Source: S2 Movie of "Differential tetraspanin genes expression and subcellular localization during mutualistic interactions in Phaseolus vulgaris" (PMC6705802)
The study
The authors catalogue the tetraspanins (proteins with four transmembrane domains) of common bean, Phaseolus vulgaris cv. Negro Jamapa, measure their gene expression in roots, root hairs, nodules and mycorrhizal roots, and use GFP fusions to examine where some of the proteins are in living cells.

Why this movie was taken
It is part of the live-cell localization work. It shows epidermal cells of a composite plant (transgenic hairy roots made with Agrobacterium rhizogenes) expressing PvTET6 fused to GFP under the constitutive 35S promoter. Green is GFP fluorescence and reports the fusion protein; no second marker is described. Single panel, spinning disk confocal. No rhizobia or other treatment is mentioned for this movie. The printed clock runs from 0 to 140 sec over 65 frames, about 2.2 s apart if evenly spaced; the caption instead states 40 images 15 s apart, which does not match, so the frame interval is uncertain. There is a scale bar, but its length is not given.

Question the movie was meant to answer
Where in living root epidermal cells is the PvTET6-GFP signal, and does its distribution change over time?

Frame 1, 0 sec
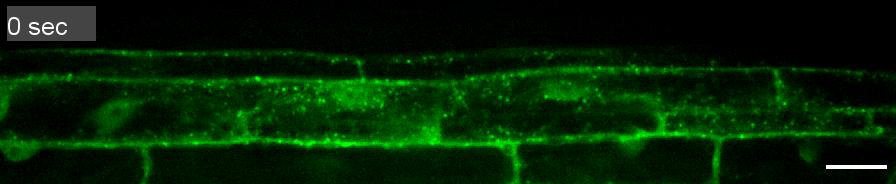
These root epidermal cells are long and joined end to end. In mature cells like these, a large vacuole usually presses the cytoplasm into a thin layer against the plasma membrane. Tetraspanins are made at the ER and travel through the Golgi; in other systems they organise membrane microdomains and also occur on endosomes and secreted vesicles. The movie asks where PvTET6-GFP sits along this route and whether its carriers move, which in plant cells usually depends on actin-myosin streaming.

At the start, PvTET6-GFP outlines the cells along side and end walls, consistent with plasma membrane. Neighbouring cells' membranes lie too close to separate across a wall, and without a second marker the thin cortical cytoplasm could contribute. The fusion also labels many small puncta, densest in the middle cells and beaded along some edges; these are probably Golgi, trans-Golgi or endosomal compartments. Dark interiors fit vacuoles. Broader oval patches in several cells are probably nuclei with surrounding cytoplasm and ER; signal there could be newly made fusion or GFP cleaved from it. The strong 35S promoter may overfill the secretory pathway, so internal signal need not match native PvTET6. One frame cannot show whether puncta are moving.

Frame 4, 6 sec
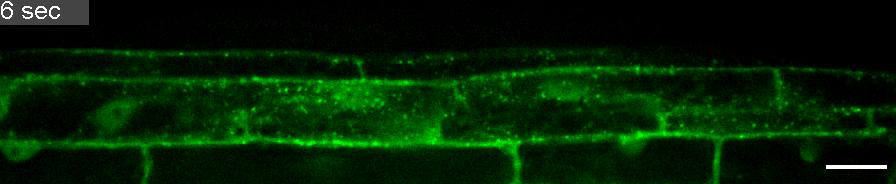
The puncta are mobile within seconds, and some already share a direction, while the larger pools of PvTET6-GFP hold nearly still. Along the upper border of the leftmost cell, a train of beads slides leftward toward the cell's end, by about a fifth of the scale bar in 6 sec. The beads ride on the outer side of the border signal, so they could belong to this cell or to the neighbour across the wall. A punctum on the vacuole-facing side of the same border stays put from 4 sec. Opposite behaviour within so short a distance, with steady cell outlines, excludes whole-root drift and fits small organelles carried on actin by myosin beside others that are tethered, though the movie does not test the motor. Puncta in the middle cells also change arrangement, too crowded to follow most individually. Nothing here shows fusion with the plasma membrane.

The oval patch in the left cell keeps a small dark centre. If that is a nucleolus, GFP fills the nucleoplasm, favouring cleaved GFP; if it is the nucleus itself, the signal is perinuclear ER and cytoplasm.

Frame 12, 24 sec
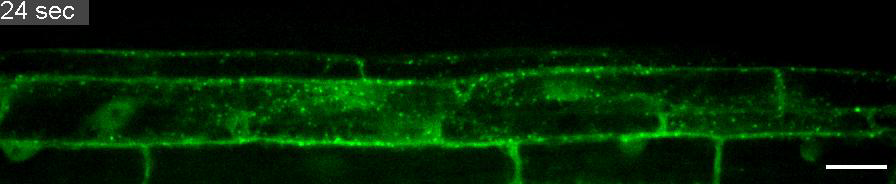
Cytoplasm at the cell ends is being reshaped and PvTET6-GFP organelles run along the borders, while the border signal keeps its overall pattern. The beads on the leftmost cell's upper border reach the cell corner by 21 to 24 sec and gather there. Beneath the right-hand cell's upper border, spots in its far half move leftward by about a third of the scale bar. Such directed runs fit transport along actin.

At the end wall between the left and middle cells, the labelled material begins as a column with a small dark gap at its base, forms two parallel strips by 13 to 17 sec, and has largely filled the gap by 21 to 24 sec. The dark space is probably a vacuole lobe that cytoplasm and ER flow around, though a slight focal shift could contribute. At the next cell end, a labelled limb hangs from the upper border where that border steps between cells. It stays in place, so it is probably part of a tilted end wall; a second arm rises from its tip by 17 to 24 sec, making a V, probably a cytoplasmic strand in the right-hand cell.

One punctum near the first end wall stays put until about 17 sec, then fades or disperses, and another near the far-right end wall remains from 13 sec. Such pauses fit tethering, but do not show delivery to the membrane.

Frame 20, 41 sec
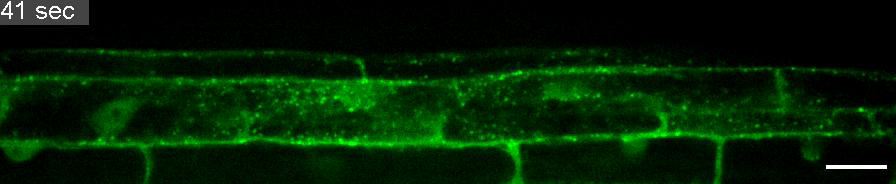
The cytoplasm of the middle cells keeps rearranging around the vacuole, with some PvTET6-GFP organelles riding along and others parked. One punctum crossing the thin cytoplasm over the vacuole shifts leftward from 24 to 35 sec, about a third of the scale bar, and probably joins the lower corner of the labelled patch under the upper wall by 37 to 39 sec. Meanwhile, a spot beside that patch stays put throughout, and another holds at its lower edge from 32 sec. Such neighbours argue against bulk drift and fit intermittent attachment to actin, probably via myosin. The patch also puts out a brief finger at 26 sec, gone by 30 sec. Beneath the right-hand cell's upper border, near the middle cell, puncta creep rightward together by about a third of the scale bar.

The V loses its newer arm by 30 sec, while the limb hanging from the border remains. The left-hand column thins but keeps its place, so it may still be part of an end wall that leaves focus before reaching the upper wall; a lasting cytoplasmic strand is the alternative.

The left oval keeps its rounded dark centre, consistent with a nucleus with its nucleolus. PvTET6-GFP at the cell borders shows no clear net change.

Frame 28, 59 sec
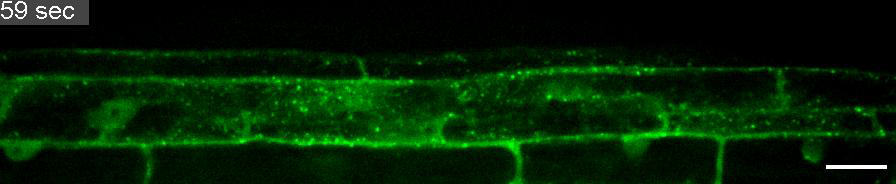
The middle cell redistributes a cytoplasmic pool within seconds, and a long-parked organelle finally shifts. The labelled patch under its upper wall shrinks and becomes more diffuse from 41 to 59 sec, fitting cortical cytoplasm and ER draining away or leaving focus better than a nucleus. The punctum at its lower edge, present since 32 sec, holds until 56 sec. By 59 sec a fainter spot lies slightly farther into the cell, probably the same organelle released after at least 24 seconds. A second spot rests at the patch corner from 48 to 52 sec and is gone by 56 sec; a streak, then a spot, appears farther inward, perhaps the same carrier.

Beneath the right-hand cell's upper border, the puncta that had crept rightward nearly stall, then set off again at about 57 sec, another switch between resting and moving.

At the middle cell's right end, the broad labelled column becomes a curved rim around a dark space, probably cytoplasm thinned around a vacuole lobe. The left oval keeps its dark centre as its surroundings extend toward the lower wall.

Puncta still line the inner side of the lower border, but no fusion is visible, and PvTET6-GFP's border pattern persists.

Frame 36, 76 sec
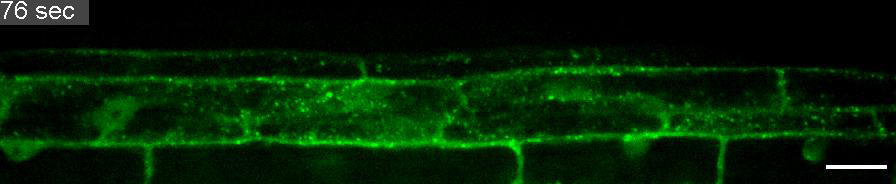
In the right-hand cell, PvTET6-GFP organelles now run beneath the upper border from both ends toward each other. One group moves rightward by about 0.7 scale bar between 59 and 76 sec, while spots farther along move leftward by roughly a third of a bar. Opposed runs beneath one border argue against a single bulk stream and suggest actin tracks of opposite polarity, or two currents that meet.

In the middle cell, organelles gather. Under the upper wall, separate puncta at 59 sec form an arc over a small dark oval by 65 to 67 sec, then condense by 74 to 76 sec into one bright spot with a faint tail. The oval is probably a vacuole lobe or plastid that the organelles must skirt. The spot could be clustered Golgi or endosomes, fused compartments, or organelles overlapping below the resolution.

The organelle released at 59 sec moves hardly farther inward, drifts back toward the patch by 72 sec and is very faint by 76 sec, so no sustained run follows. A labelled streak appears beside the upper cross-wall junction by 67 sec and stays, probably gathered cortical cytoplasm.

At this cell's right end, the curved rim gives way to a beaded, slanting line that joins the limb standing at the upper border since the start, so a tilted end wall lined by shifting cytoplasm is likely. The border signal persists.

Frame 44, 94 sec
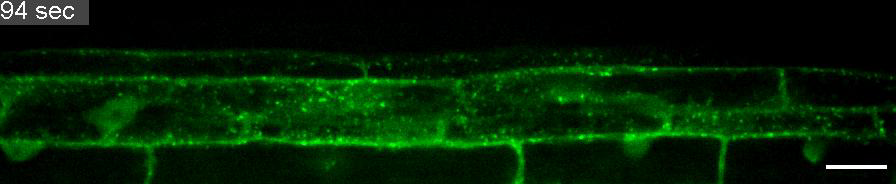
In the cell to the right of the middle cell, the two opposed groups of PvTET6-GFP organelles meet. Along the inner side of its upper border, the rightward group advances about a third of a scale bar from 83 to 94 sec, slower than before, while the leftward spots ahead of it arrive by about 85 sec and stop. The rightward group therefore bunches against them while the border signal stays in place. This fits organelles in cortical cytoplasm on actin tracks or local streams that converge, rather than PvTET6 flowing within the plasma membrane. In Arabidopsis, rapid movement of Golgi stacks and other large organelles depends on myosins XI (PMC3432474).

Movement nearby differs: a bright spot in the central strand creeps rightward, then nearly stops after 85 sec; another stays put from 85 sec, and a lower-border cluster is parked from 83 sec. Local tethering or slower cytoplasm could explain this.

In the middle cell, the bright spot from 76 sec holds its place until about 90 sec, then gives way to separate puncta by 94 sec, favouring temporary clustering over fusion. The slanting line at its right end becomes fragmented, though its upper limb remains. The left oval's dark centre is only slightly less distinct, so the nuclear reading stands as probable.

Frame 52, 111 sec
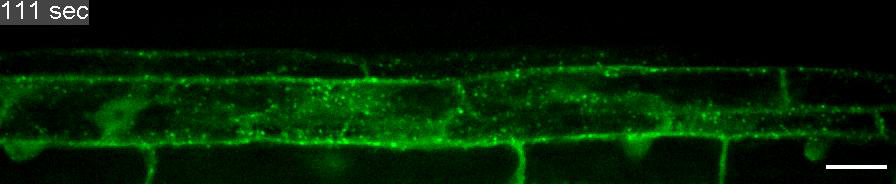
The convergence of PvTET6-GFP organelles beneath the right-hand cell's upper border ends in a stop. The last of the rightward group reach the meeting place at about 100 sec, pile up there and hold through 109 sec, as expected if organelles detach from actin, reach the end of their tracks or enter slower cytoplasm. Counted from 24 sec, this group has covered nearly two scale bars, with a stall before 57 sec, so directed transport here lasts over a minute. In the central strand, the brighter organelle fades from 96 to 103 sec, by dispersal or leaving focus, while its neighbour stays parked to 111 sec, at least 26 seconds, though dimmer at the end. Different fates within one strand point to local tethering rather than uniform flow.

At the middle cell's right end, the line that had fragmented is again nearly continuous by 109 to 111 sec, running from the upper border to the column below. Because its upper limb has not changed place, this is probably the tilted end wall with labelled cytoplasm refilling beside it, although a cytoplasmic strand remains possible.

The left oval's dark centre is still about a third dimmer than its surroundings, which keeps the nuclear reading. PvTET6-GFP's border pattern persists.

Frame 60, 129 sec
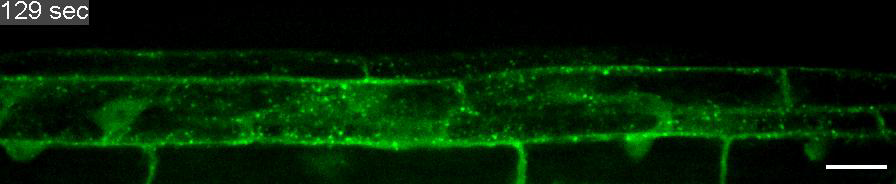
The middle cell's cytoplasm again draws in at one place while organelles park close by. A short strand labelled with PvTET6-GFP, reaching inward from the lower border at 111 sec, shortens as a bright spot builds at its base by 118 to 120 sec. By 122 sec the strand is gone, and the spot stays on the vacuole-facing side to 129 sec. The strand was probably cytoplasm retracting with its organelles, although an organelle arriving as the strand left focus would look similar. A second spot, at the border itself, keeps its place, and the inner spot edges slightly toward it, but they remain separate.

Beneath the upper wall, one punctum holds its place from 113 to 129 sec. A brighter one appears between it and the wall by 127 sec, too late to tell whether it docks. In the right-hand cell, the organelles gathered where the two groups met stay there.

At the middle cell's right end, the line keeps its upper limb and its lower limb to the column, and a short labelled branch reaches from their meeting point into the right-hand cell by 116 to 118 sec. A fixed line with a changing branch fits a tilted end wall with a cytoplasmic strand attached. PvTET6-GFP's border pattern persists.

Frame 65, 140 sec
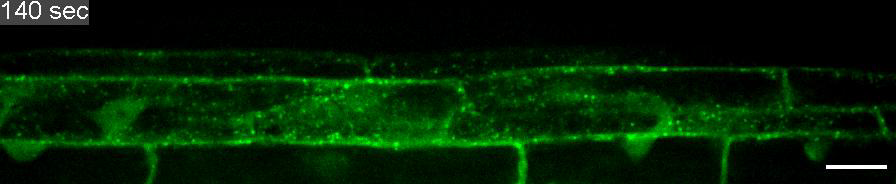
The middle cell's cytoplasm keeps shifting around parked PvTET6-GFP organelles until the movie ends. The bright spot that appeared beneath the upper wall by 127 sec stays almost fixed through 140 sec, while the fainter, long-parked punctum below it dims and seems to slip sideways from about 138 sec. At the lower border, the vacuole-facing spot holds until 135 to 138 sec, then moves toward the border and crowds against the second spot by 140 sec. This completes their gradual approach, but one frame of contact cannot distinguish clustering from fusion, or show delivery to the plasma membrane. At the cell's right end the dark interior becomes clearer and ends sharply at the slanting line, as a vacuole would against a tilted end wall, although a small focus change could contribute.

Over 140 sec, then, PvTET6-GFP keeps a stable cell-border pool, consistent with plasma membrane, alongside a dynamic pool of intracellular puncta that alternate between directed runs and long stops. The related PvTET8-1-GFP also labels plasma membrane and moving puncta in bean roots, where its authors suggest multivesicular bodies or small vacuoles (PMC10352089). Here the puncta's identity, their motor, and how far 35S overexpression shapes this distribution remain untested.

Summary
These root epidermal cells hold PvTET6-GFP in a stable border pool and a restless internal one. The border signal, consistent with plasma membrane, keeps its pattern from 0 to 140 sec. Inside, probable Golgi, trans-Golgi or endosomal compartments alternate between directed runs and stops, some over 20 seconds long. Beads on the leftmost cell's upper border run to its corner by about 24 sec. In the right-hand cell, organelles beneath the upper border travel from both ends, meet between about 85 and 100 sec, and stay there; the rightward group covers nearly two scale bars from 24 to 100 sec. In the middle cell, puncta gather by 74 to 76 sec and separate by 94 sec. This start-stop behaviour fits actin-myosin transport, which was not tested.

Cytoplasm also reshapes around dark spaces, probably vacuole lobes. The root shifts slowly, by roughly a tenth of the scale bar over the movie, too little to explain the runs. The slanting line at the middle cell's right end keeps its upper limb in one place throughout, where the upper border steps between cells, so it is probably a tilted end wall with labelled cytoplasm moving beside it. The left cell's nucleus-like oval and vacuole area brighten slightly while the middle cell's upper patch dims, so a slow focus change may contribute to gradual trends.

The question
The movie answers this partly. PvTET6-GFP lies at cell borders, in mobile puncta and in diffuse pools resembling cytoplasm, ER and nuclear regions; 0 sec shows all three. Border brightness changes by only about 15% or less in the stretches measured, with no common direction, whereas puncta and internal cytoplasm rearrange throughout. No net transfer between pools or fusion with the plasma membrane is visible. A steady border could still hide exchange of protein. The related PvTET8-1-GFP shows a similar plasma membrane and dynamic puncta pattern in bean roots (PMC10352089). Without markers, plasma membrane cannot be separated from cortical cytoplasm here, and 35S overexpression may fill compartments native PvTET6 does not. The clock and caption disagree, so durations and speeds are provisional.

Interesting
1. Organelles beneath the right-hand cell's upper border approach from opposite directions, meet and stop (about 57 to 109 sec), while others nearby stay parked. Opposed movement argues against one bulk stream; actin tracks of opposite polarity ending at a tethering site, or two converging currents, could explain it. Movement is fairly certain, the mechanism is not. Test by imaging with an actin marker and applying latrunculin B or a myosin inhibitor.

2. Puncta in the middle cell cluster by 76 sec and separate by 94 sec. This could be temporary contact between Golgi or endosomes, or just crowding. Confidence is moderate for clustering, low for contact. Test with Golgi, multivesicular body and endosome markers in fast three-dimensional imaging.

3. Labelled oval bodies, one in the left cell and others in the lower cells against the wall shared with the upper file, sometimes show a dark centre (76 sec). They are probably nuclei, with signal from perinuclear ER or cleaved GFP. Confidence is moderate for nuclei, low for the signal's source. Test with DNA and ER markers, and a GFP immunoblot for free GFP.

